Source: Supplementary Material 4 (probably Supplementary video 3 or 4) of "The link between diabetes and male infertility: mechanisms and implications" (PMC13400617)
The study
The authors compare semen, hormones and markers of cell death in 39 men, with or without diabetes and with normal or abnormal semen parameters. Semen was collected after 3-5 days of abstinence, kept at 37 °C and examined under WHO guidelines.

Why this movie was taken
It belongs to a set of recordings of human semen samples used to check how patients were classified. It is a single-panel phase-contrast view recorded with OCTAX EyeWare 2.2.2.318; no fluorescent marker is described, so the grey tones are optical contrast. A sperm cell has a head, a midpiece and a single long tail (flagellum). The patient and group (diabetic or not) are not stated. The two frames supplied show no printed clock or scale bar; frame interval and magnification are not given.

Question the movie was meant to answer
How many sperm are in the field, what do their heads, midpieces and tails look like, what else is present, and do the sperm move?

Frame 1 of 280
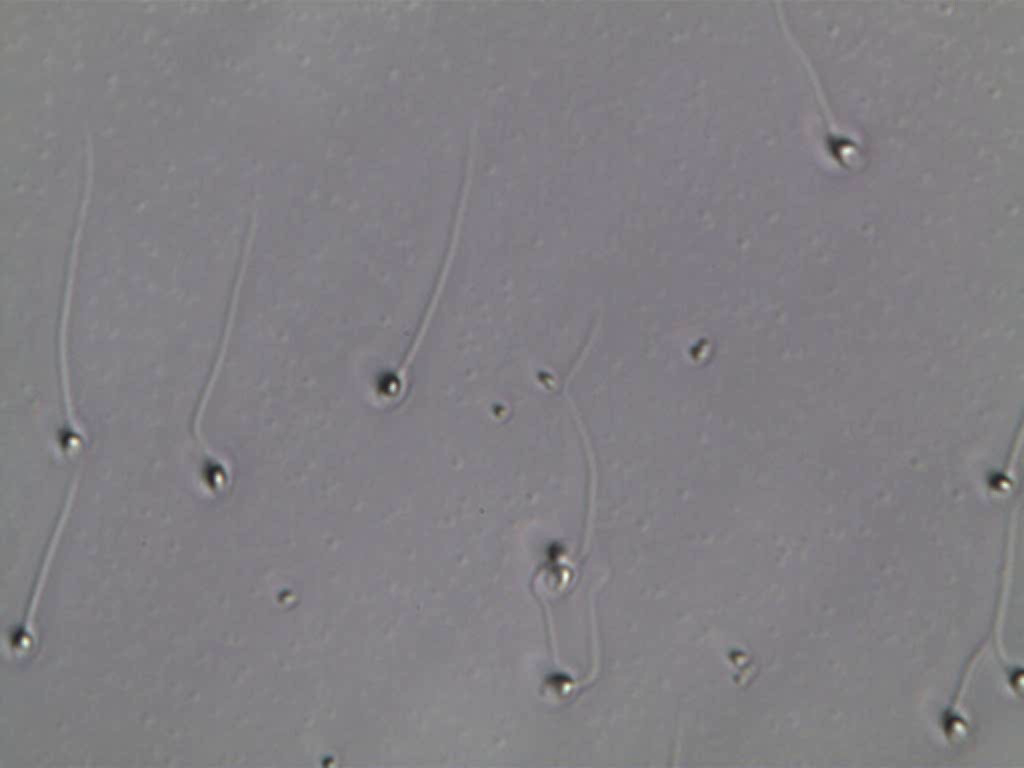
Human sperm lie sparsely in seminal fluid, about ten cells with recognisable heads, and this field asks whether they are built and powered to swim. Each head carries condensed paternal DNA under an acrosome. Behind it, the midpiece mitochondria and glycolysis along the tail supply ATP to axonemal dynein, which slides microtubules so that bends travel down the flagellum and push the cell head-first. The study compares semen from men with and without diabetes, a condition linked elsewhere to oxidative damage and poorer motility; this donor's group is unknown.

Most sperm here have one compact, refractile head and a long tail in a shallow curve, without the deep bends of vigorous beating. Many tails trail the same way from their heads, so fluid flow has probably aligned them, although shared swimming direction could do the same. One still image cannot separate live, immotile and dead cells.

Near the centre, one sperm has a rounded, looped region beside its head, with flagella passing close to a second head below. This could be a coiled tail, retained cytoplasm or overlapping cells. Midpiece defects cannot be judged reliably at this resolution. Small tailless bodies nearby may be detached heads, cytoplasmic fragments or other debris; no clear leukocyte stands out.

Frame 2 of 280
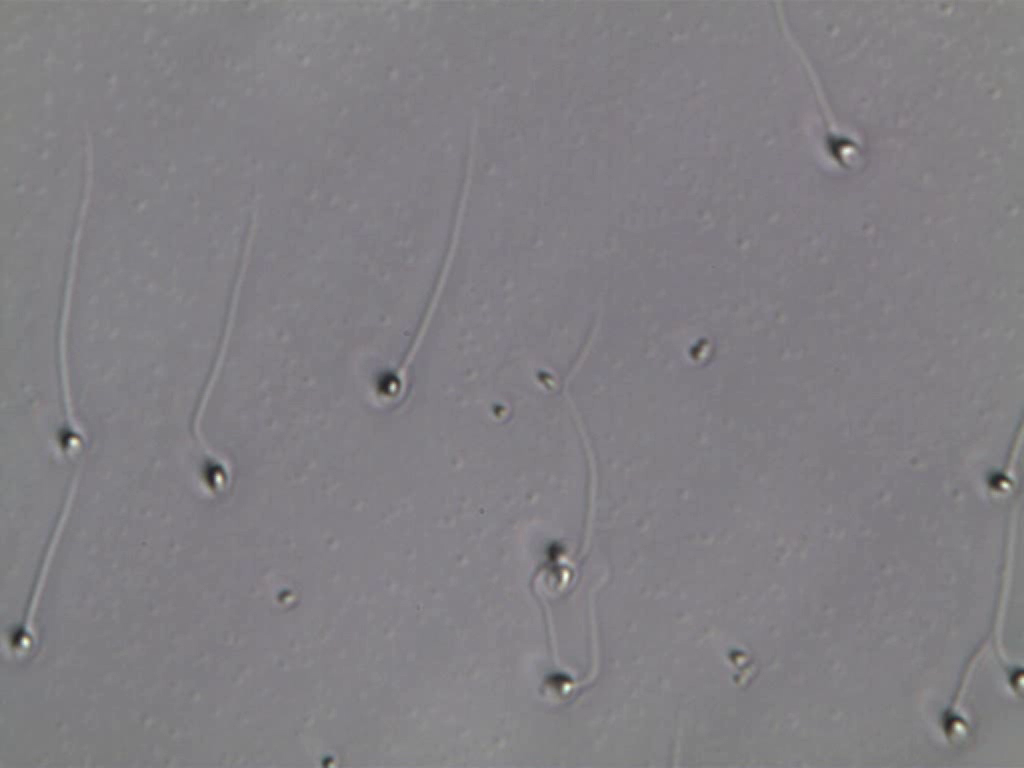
The sperm do not swim or visibly beat over this single frame step: every head keeps its place and every tail keeps the same curve, including the thin distal ends, where a travelling bend would normally sweep widest. Human sperm elsewhere typically beat around 10-20 times a second, so at ordinary video rates even one step should shift an active tail. The interval here is unknown, though, so this only hints that dynein-driven sliding is stopped or very weak, and it cannot tell dead cells from live, immotile ones.

The small tailless bodies also stay put, so no flow is detectable now. If flow aligned the tails, it probably did so earlier, perhaps as the sample was loaded; shared active swimming becomes a weaker explanation. The looped region near the central head also holds its shape, which leaves coiled tail, retained cytoplasm and overlapping cells all possible.

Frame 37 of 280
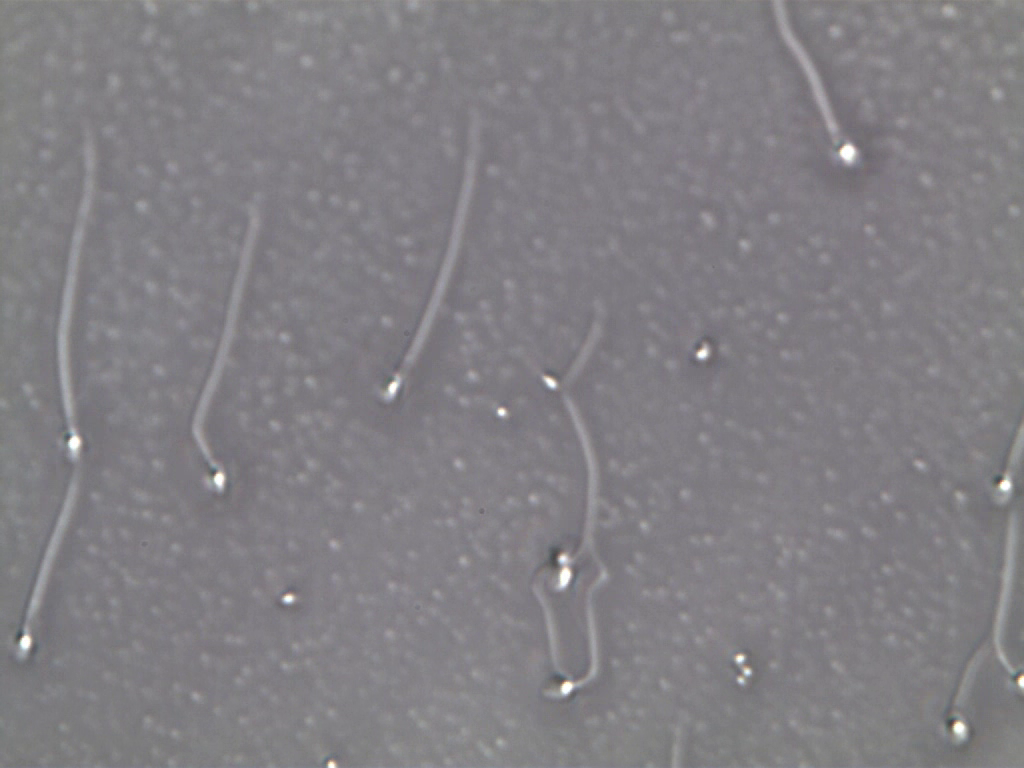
The sperm remain still across these 35 frames: each head keeps its position and each flagellum keeps its curve out to the tip, so no bend passes along any tail. This strengthens the case that dynein-driven sliding has stopped. A live sperm stuck by its head still lashes its tail (PMC5680276), so adhesion at the head alone would not explain such stillness. The brighter heads and thicker tails come from a change of focus, not from swelling or acrosome loss.

That change also brings out many fine granules, perhaps seminal protein or debris, and they hold their places too. Particles this small normally jitter in free fluid, so the granules are probably stuck to the surface or held in a dried or gelled film. They do not show which, because in a companion recording from this study sperm swim among granules that also stay put. The cells could therefore be trapped by the preparation, or be dead or immotile and stuck to the glass.

Beside the central head, the line rising on one side of the lower head can now be followed past the central head, through a small kink, into the long flagellum above, where a short stalk from the central head joins as well. Two flagella probably run side by side there, so overlapping cells are likelier than a single coiled tail. The line on the other side, which starts at the rounded outline, remains unexplained.

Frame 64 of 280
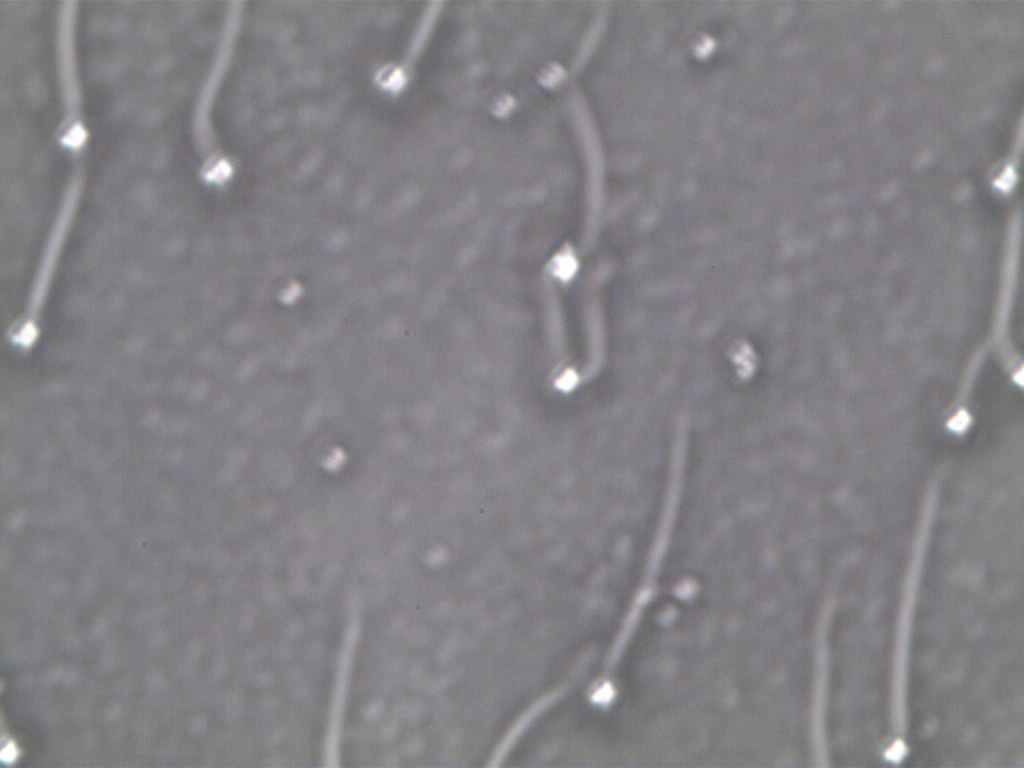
The sperm still do not swim or beat: the whole field shifts together because the stage was moved, and each cell keeps its tail curve and its spacing from neighbours and debris. Loosely suspended cells would be expected to drift or swing their tails after such a jolt, so these are probably held to the glass or in a set film, and their stillness still says little about the donor's motility.

The move reveals several more sperm, with the same compact heads and long, shallow-curved tails, mostly trailing the same way. Alignment over this wider area fits flow or spreading during preparation, with the cells fixed in place afterwards. Small granules lie against one new tail, perhaps debris caught on it.

Refocusing partway through restored the rounded outline beside the central head before it blurred again, so its coming and going is optical and reports no change in the cell. The kinked flagellum joining the one above the central head reappears whenever focus returns to the same level, so that overlap is a stable arrangement.

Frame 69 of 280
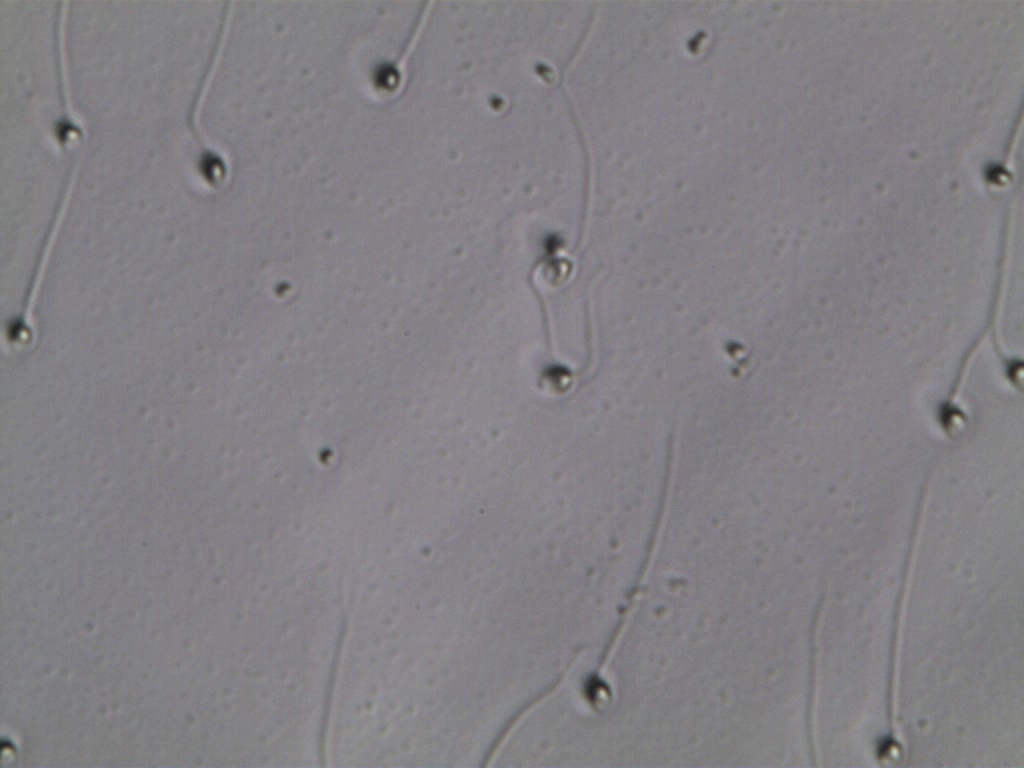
The sperm still show no swimming or beating: through this focus sweep each flagellum keeps its curve to the tip and each cell keeps its spacing from its neighbours, apart from a slight shift shared by the whole field. The heads' turn from bright to dark-edged is optical, so it does not report a loss of viability or an acrosome reaction.

The sharper focus shows slender tails and several compact, roughly oval heads, but no distinct midpiece, so mitochondrial sheath defects stay beyond judgement. The small tailless bodies are well below head size, making cytoplasmic fragments or other debris likelier than detached heads.

Beside the central head, the rounded outline now looks like a thin line that runs into the filament leading to the lower head. A flagellum curling around that head is therefore somewhat likelier than retained cytoplasm, but whose flagellum it is, and whether it is a tail defect or a chance overlap, remains unclear.

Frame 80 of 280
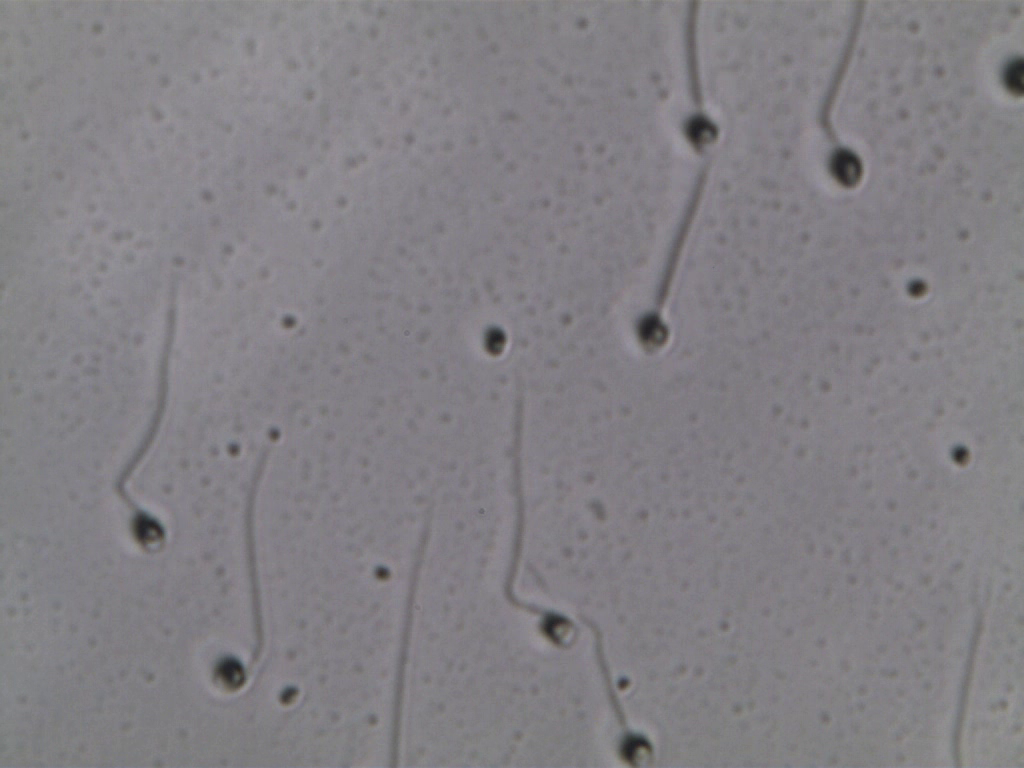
The sperm carried over from the last view still show no swimming or beating: a fast sideways stage move shifted them together, and they kept their spacing and the curves of their visible tails. That again fits cells held to the glass or in a set film. The newly revealed sperm appear sharply only at the end, so their motility cannot be judged yet.

These new cells add something about form. At least two bend sharply a short way behind the head, near where the midpiece should meet the rest of the tail, and one carried-over sperm shows a milder angle there. A weak midpiece or annulus could make a flagellum fold at this point, but osmotic stress or drag during spreading could too. Most new tails still trail the same way, consistent with flow.

One dark oval body without an obvious tail is about three-quarters as long as a sperm head, so it could be a small detached head, a cytoplasmic fragment or debris; it is larger than the small bodies nearby.

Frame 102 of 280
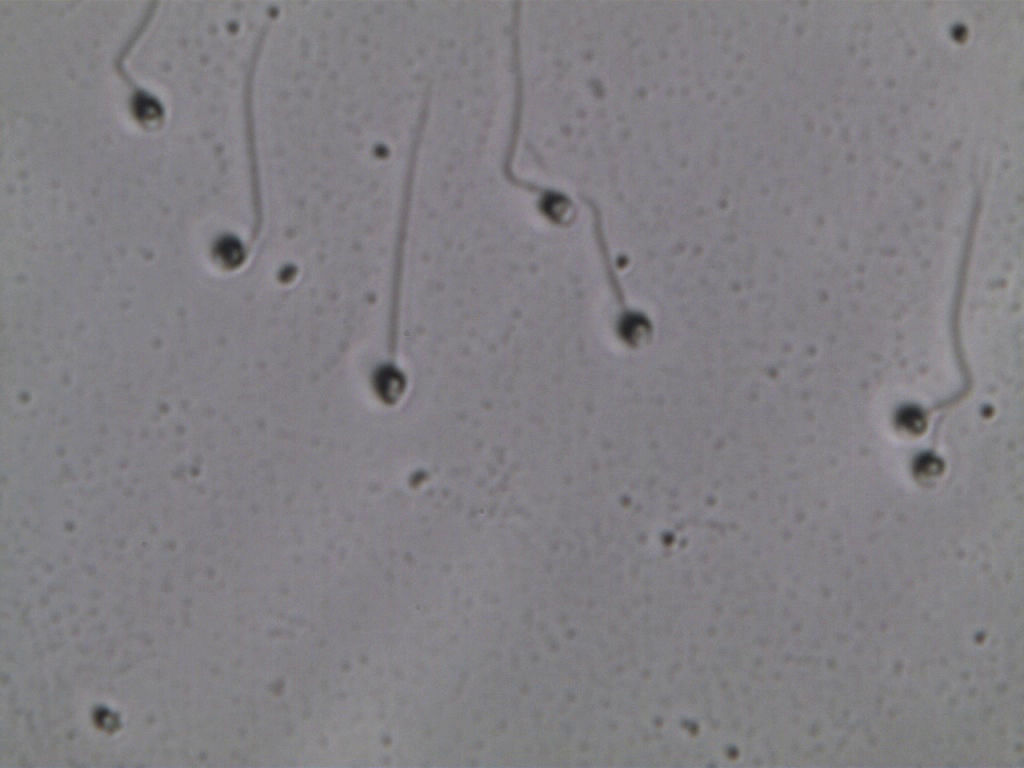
The sperm revealed last time can now be judged, and they do not swim or beat either: through a focus sweep each stayed in place with its flagellum's bends unchanged, then a quick stage move carried cells and granules together by the same distance. A sharp bend that neither travels nor relaxes is a fixed fold, not part of a beat.

The focus sweep resolves one folded pair. The lower sperm's flagellum runs over the upper sperm's head, leaves it as a second thin line and rejoins the upper flagellum just beyond the fold. The two flagella therefore overlap and lie together, and contact with a neighbour becomes a possible cause of folding.

The move brings two more heads into view at the end of a known tail, which folds near where the midpiece should end, as in the earlier bent cells. A faint second line runs from the fold to the lower head and the tail tip looks split, so two sperm with flagella lying side by side are likelier than one double-headed cell. Two of the folds now sit where flagella meet, so contact or drag during spreading fits better than chance, while a shared weak point or osmotic change remains possible.

Another straight-tailed sperm now shows its head. Beyond these cells lie mostly granules and small tailless bodies, so sperm are unevenly spread and one field would misjudge their number.

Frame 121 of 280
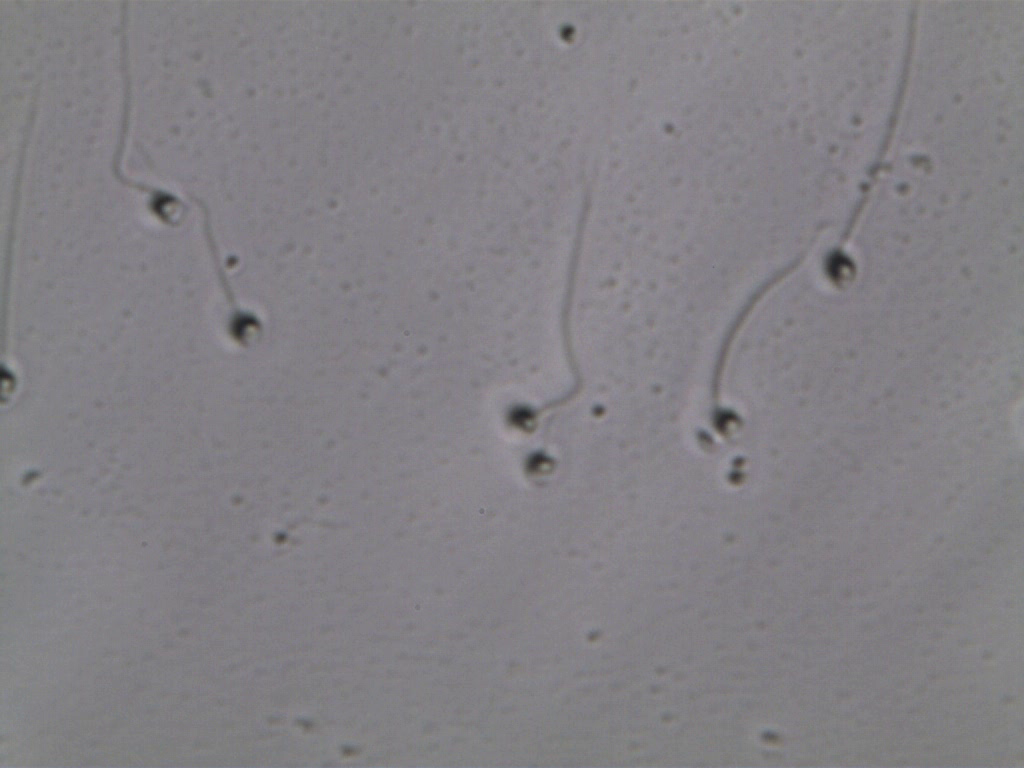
The sperm already in view still do not swim or beat: through another focus sweep every head stayed put and every flagellum kept its shape. A quick stage move then brings back a sperm seen before, recognisable by the granules lying against its flagellum, together with a neighbour of which only the tail had shown. The returning cell and the granules around it lie just as they did about 50 frames and three stage moves ago, to within a few hundredths of a head length. A swimming or drifting cell would have changed its spacing in that time, so these are attached to the glass or held in a set film.

The neighbour's head is newly exposed. Its flagellum and that of the returning cell curve smoothly, without the sharp fold near the midpiece, so whatever folds the others is not acting equally on all cells. A local weakness, uneven drag or contact fits, but osmotic stress remains possible because cells differ in their response.

The neighbour's tail reaches the returning sperm's head and fades just beside it, much as in the earlier head-to-tail pairs. Cells caught on one another or simply overlapping could explain this; attachment is unproven. Small tailless bodies beside the lower head are too small to be normal heads and are probably debris or cytoplasmic fragments.

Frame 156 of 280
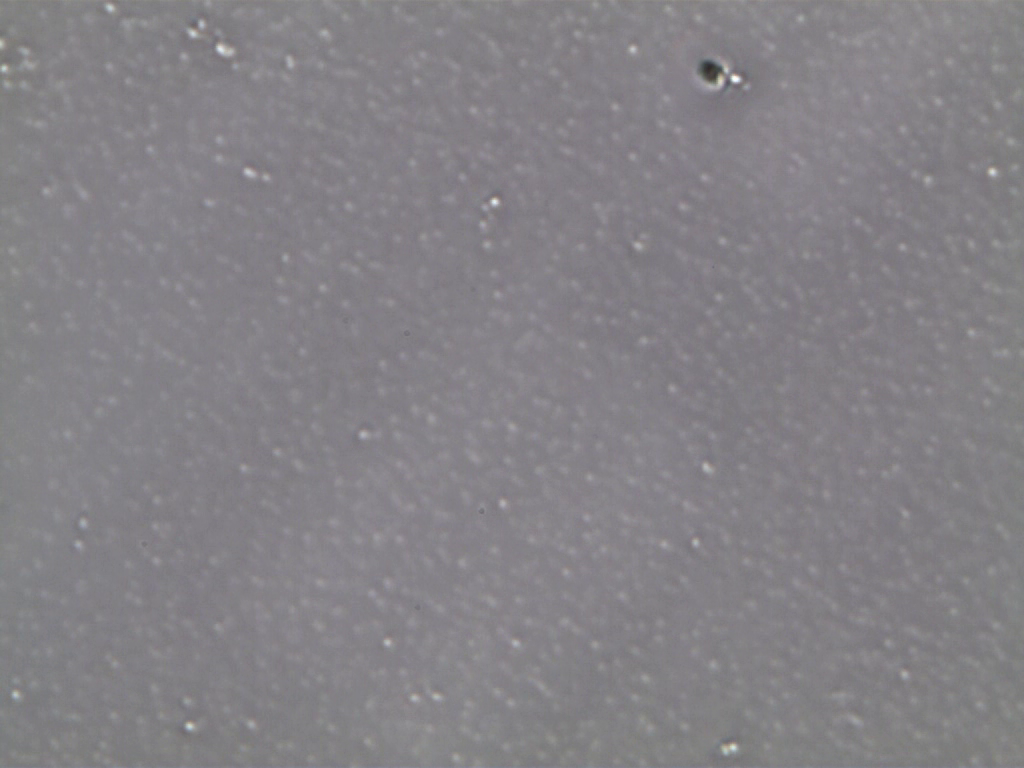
The sperm that could be followed still do not swim or beat. After a sideways stage move, the sperm with granules on its flagellum keeps its tail curve and its granules, and two gently curved flagella come in with their heads. Neither cell is wholly new: one was seen complete earlier and the other by its tail alone. Both have returned at their old spacing, to within about a twentieth of a head length, and hold their curves through a focus change. Over some 60 frames and four stage moves these cells have therefore neither swum nor drifted, as expected if they are stuck to the glass or held in a set film. These two lack the sharp fold near the midpiece, so folding remains limited to some cells, which fits local weakness, contact or uneven drag better than a stress acting equally on all.

In the pair, the lower sperm's tail runs beside the other's head rather than ending at it, so simple overlap is somewhat likelier than attachment, though not proven.

A fast vertical move then reaches an area with no recognisable whole sperm, only granules and one roughly head-sized dark body bearing a smaller one. It shows no tail, so it may be a detached head with debris or a small round cell. Bright granules emerge through focus yet hold their places, so they are attached or embedded, which does not show whether the fluid has set. This empty stretch confirms uneven sperm distribution, not a low count.

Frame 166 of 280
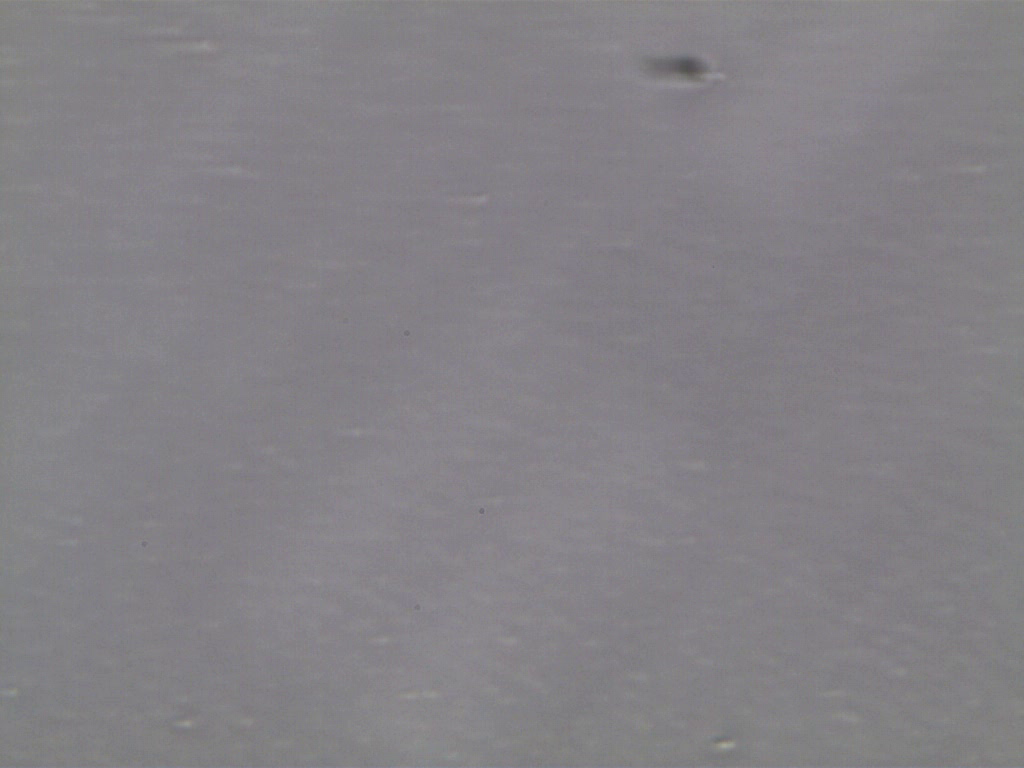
No sperm swims into this sparse area, and no flagellum comes into view, so the interval adds nothing about motility beyond the continued absence of moving cells. The granules fade in place as the focus changes, so they are not dissolving or dispersing. They show no visible jitter before a sideways stage move smears them and the dark body the same way, as expected of material stuck to the glass or held in a set film.

The roughly head-sized body stays dark while the granules lose contrast, so it is probably thicker or more refractile than they are. No tail emerges beside it through the focus sweep, which makes an intact sperm less likely, but a detached head, a small round cell or non-cellular debris all remain possible. Its small companion keeps its place, so the two may be stuck together.

A few tiny dark dots stay put while the sample moves, so they belong to the optics and are not seminal particles.

